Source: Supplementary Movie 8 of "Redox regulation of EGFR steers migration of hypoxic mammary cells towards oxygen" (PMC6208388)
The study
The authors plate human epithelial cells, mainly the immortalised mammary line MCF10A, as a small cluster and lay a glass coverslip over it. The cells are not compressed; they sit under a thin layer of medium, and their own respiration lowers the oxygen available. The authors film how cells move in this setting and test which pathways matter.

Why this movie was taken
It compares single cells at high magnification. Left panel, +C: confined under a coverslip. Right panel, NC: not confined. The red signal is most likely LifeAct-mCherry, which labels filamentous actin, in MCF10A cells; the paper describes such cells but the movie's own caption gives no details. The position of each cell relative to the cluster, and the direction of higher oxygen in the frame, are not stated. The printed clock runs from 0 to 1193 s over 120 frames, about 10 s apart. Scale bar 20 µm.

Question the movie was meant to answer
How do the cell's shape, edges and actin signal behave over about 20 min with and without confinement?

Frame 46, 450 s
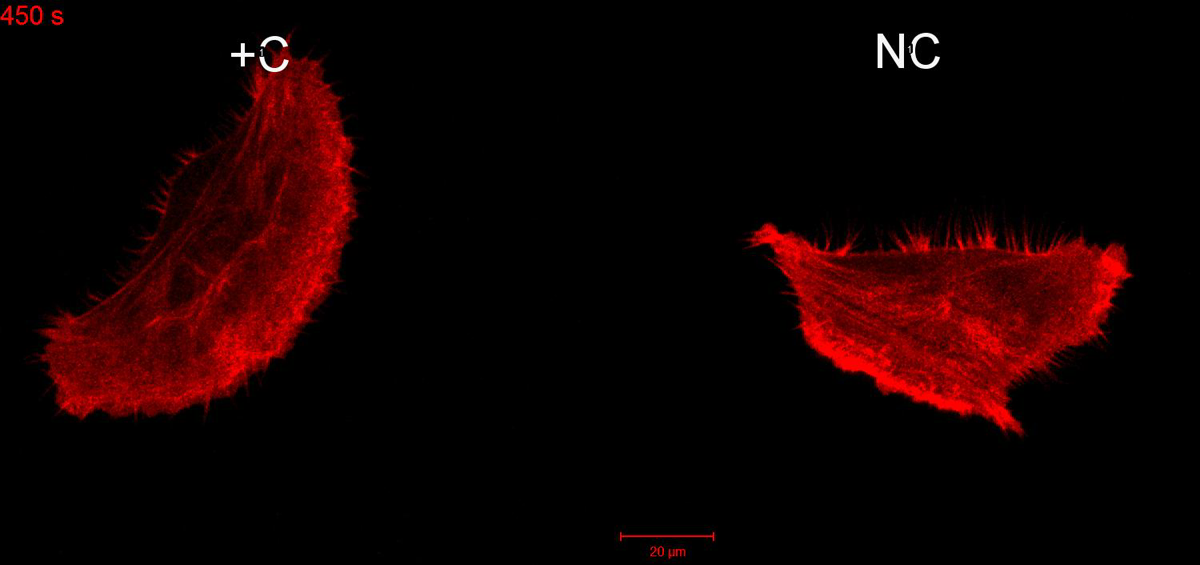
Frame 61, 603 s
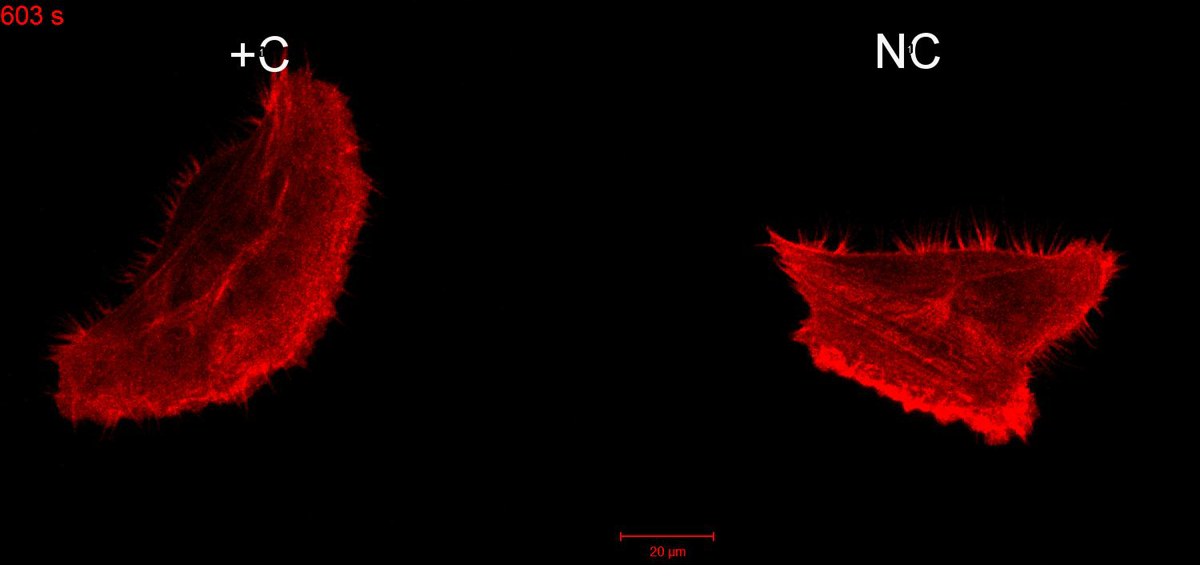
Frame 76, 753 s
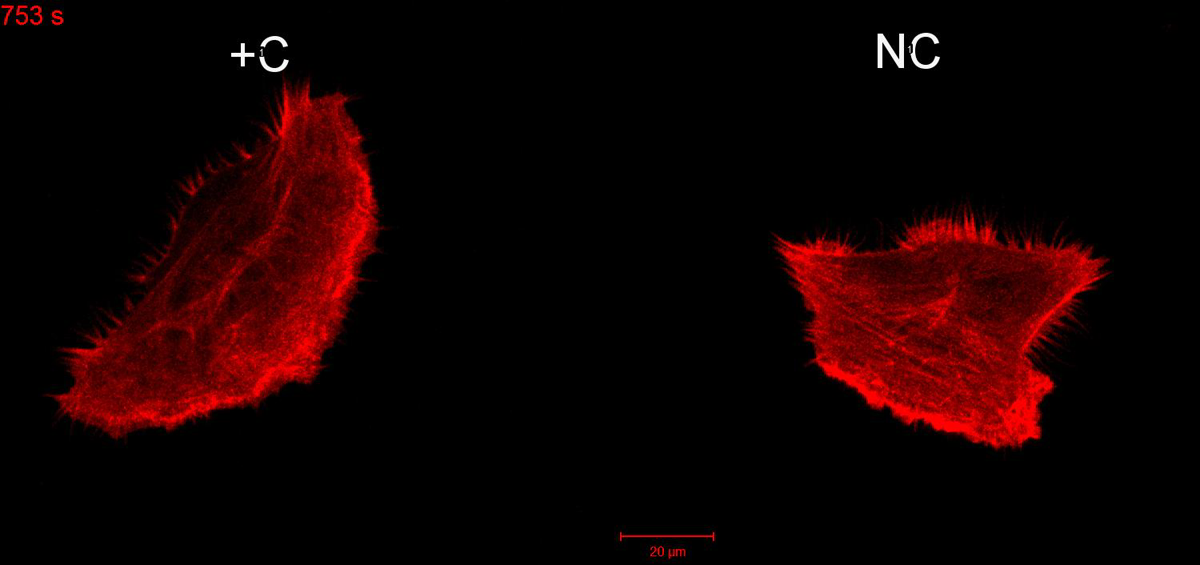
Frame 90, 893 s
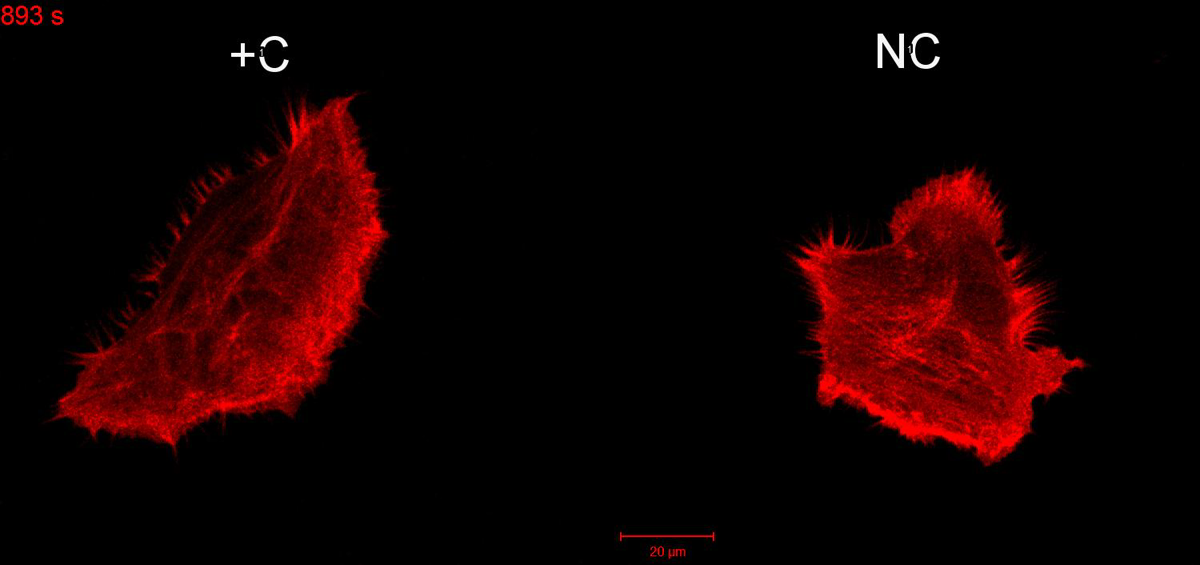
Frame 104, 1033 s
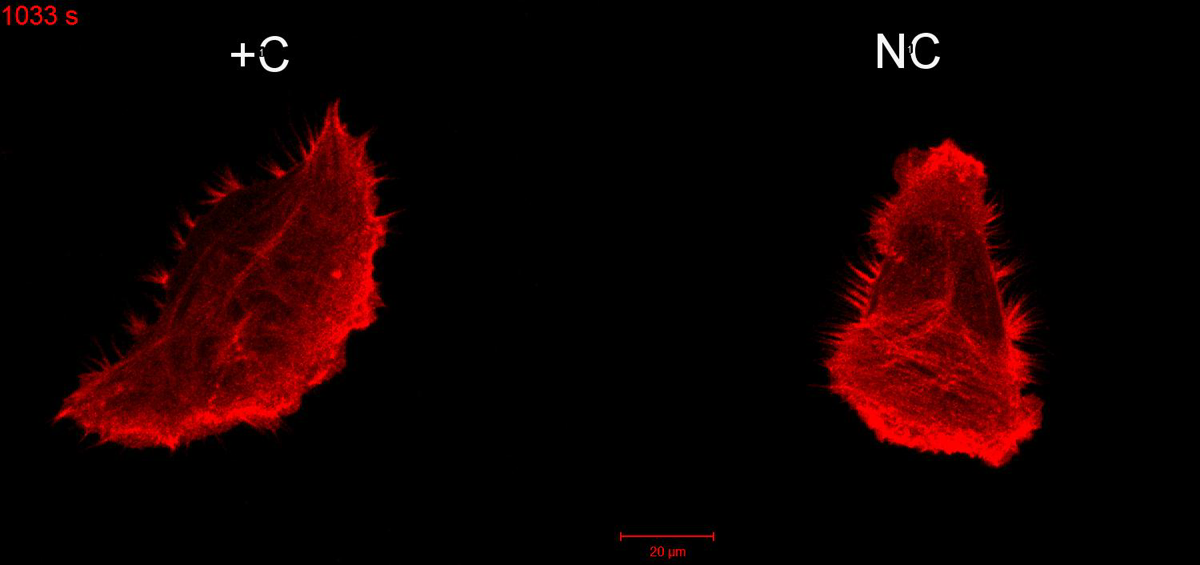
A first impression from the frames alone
The new front starts at the densest tufts of trailing fibres, which appear to become its ribs. Seen: the margin carries fibres along its whole length, but actin first fills in at two patches around the bases of dense mid-margin tufts (frames 65-69). The patches merge by frame 72 and the fan grows with radial ribs lined up with fibres still sticking out beyond it. The tuft bases already look webbed from about frame 45. Inference: old fibres may set where a rear becomes a front, by keeping adhesion sites, by membrane curvature at their bases or by holding actin seeds. This is more specific than a loss of polarity, because it predicts the site. New filopodia arising with the fan remain possible.

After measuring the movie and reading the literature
A cell's new front fills between old fibres
In the one unconfined breast cell filmed, a new front began as two actin sheets filling gaps between fibres on an edge that had been retreating, and 10 of 12 fibres could be followed into the early sheet, but this single event cannot show that fibre density chose the place.

What cannot be settled comes first. Whether fibre density sets where a rear becomes a front needs many reversals and tuft ablation. There is one cell and one main event, and the test possible inside it does not separate density from margin position.

What is seen. An unconfined mammary cell draws back its upper edge, leaving fibres, and the edge stalls by about frames 41-61. Sheet then appears at x 921-933 (frames 61-62) and x 963-969 (frame 64), with a dark notch between them until frame 70-71; by frame 72 there is one fan. The patches start beside bright tufts, filling gaps between fibres. A display change at frame 41 is too early to explain them.

Ribs. Ten of twelve fibres at frame 56 are followed to frame 70, and ten of eleven ribs traced back; in the outer band, seven of ten and nine of ten. These tracks have no null. A stricter coincidence test is clear at frames 62-70 (75% against 31%) but not at 62-72 or 60-72 (p about 0.1). Early ribs are probably inherited; later ones may not be. Tips shorten to frame 60 and then move outward with the fan, which does not prove that old fibres grew.

Site. Fringe brightness goes with earlier sheet (rho 0.44-0.62 on the fibre-bearing margin). Against density: fibre number is flat; the left corner is as bright; the first strongly filled bin was duller than its neighbours; the earlier window is weaker; tests inside the fan are mixed; margin position predicts as well or better; and tuft bases were already webbed, which makes the test partly circular. The tuft at x≈840 waits until frame 75, and the one confined cell's tufted rear retreats without a fan. Tufts are not sufficient. One fibre-free stretch stays empty to frame 85. The right-hand lobe begins shrinking about 100 s before filling, which fits a cell-wide cause, untested.

Print. The source calls unconfined lamellipodia random and, in the passages, legends and Figs 1 and 7 that I saw, gives no start sites; Figs 2-6 were not opened. Nearest opened is PMC7614879: MCF10A daughters respread along retraction fibres after division. Reversal at a trailing edge and sheets from filopodia are also in print. What is left as new is one interphase example.

Verdict. Observation confirmed, 'densest' qualified; early rib inheritance likely in this cell; site selection by density and every mechanism untested.

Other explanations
1. Fibre density causally selects the site (first reader), about 12%. For: rho 0.44-0.75; the one fibre-free stretch stays empty. Against: fibre number flat, equally bright tufts elsewhere start no fan, margin position predicts as well or better, onset partly circular, one event.
2. Shared cause as the reason for the site, about 50% (overlaps the best explanation): the mid-margin was already more protrusive or less tense, hence brighter fibres, further-out margin and later sheet. For: margin position rho 0.64-0.81; early webbing. Against: the margin trace may itself be biased by bright bases; untested.
3. Ribs are new filopodia made with the fan, about 15% before frame 70, more open after. Against: 10 of 11 ribs traced back, coincidence p≈0 at 62-70. For: coincidence weak at frame 72; tips move outward as the fan grows.
4. Display, compression or focus artefact, under 3%: the levels step is 20 frames earlier, and the upper edge goes on to advance about 110 px.
5. Nucleus or internal actin star near x≈958 sets the site, about 10%: seen below the fan; untestable with one cell.

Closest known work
Nearest opened: PMC7614879, MCF10A: states, citing earlier work, that daughter cells respread along retraction fibres, a memory of the earlier footprint. Same: old fibres guide new spreading, same cell line. Left as new: one interphase example in which a stalled rear becomes a front, with two start patches between fibres.
PMC7463699 (opened), FAK-depleted Rat2: protrusion starts at the original trailing edge. Same: reversal. Differs: perturbed cells; passages seen do not link the site to fibres.
PMC2639383 (opened): Arp2/3 spots in filopodia, Rac-dependent; lamellipodial networks sometimes protrude from filopodia. Differs: spreading cells, no rear reversal.
PMC4167701 (opened): filopodia shaft adhesions mature as lamellipodia meet them. Differs: spreading edge only.
Search results only, not opened: PMC4634128, PMC7380942. From memory, not found in this collection, so untested leads that could make this already known: Johnson and Haugh 2015, Guillou 2008, Begemann 2019.

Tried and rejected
First automatic margin trace failed; replaced by a hand polyline refined to the cortical line. Fibre number as predictor: flat. Display-level step as cause: wrong time. 'All ribs new': unlikely up to frame 70, open by frame 72. Fibre growth from tip height: withdrawn as proof, because the measure includes the sheet. Confined rear as a second case: no fan, edge measure noisy. Movies 3, 4, 7 as replicates: magnification too low.

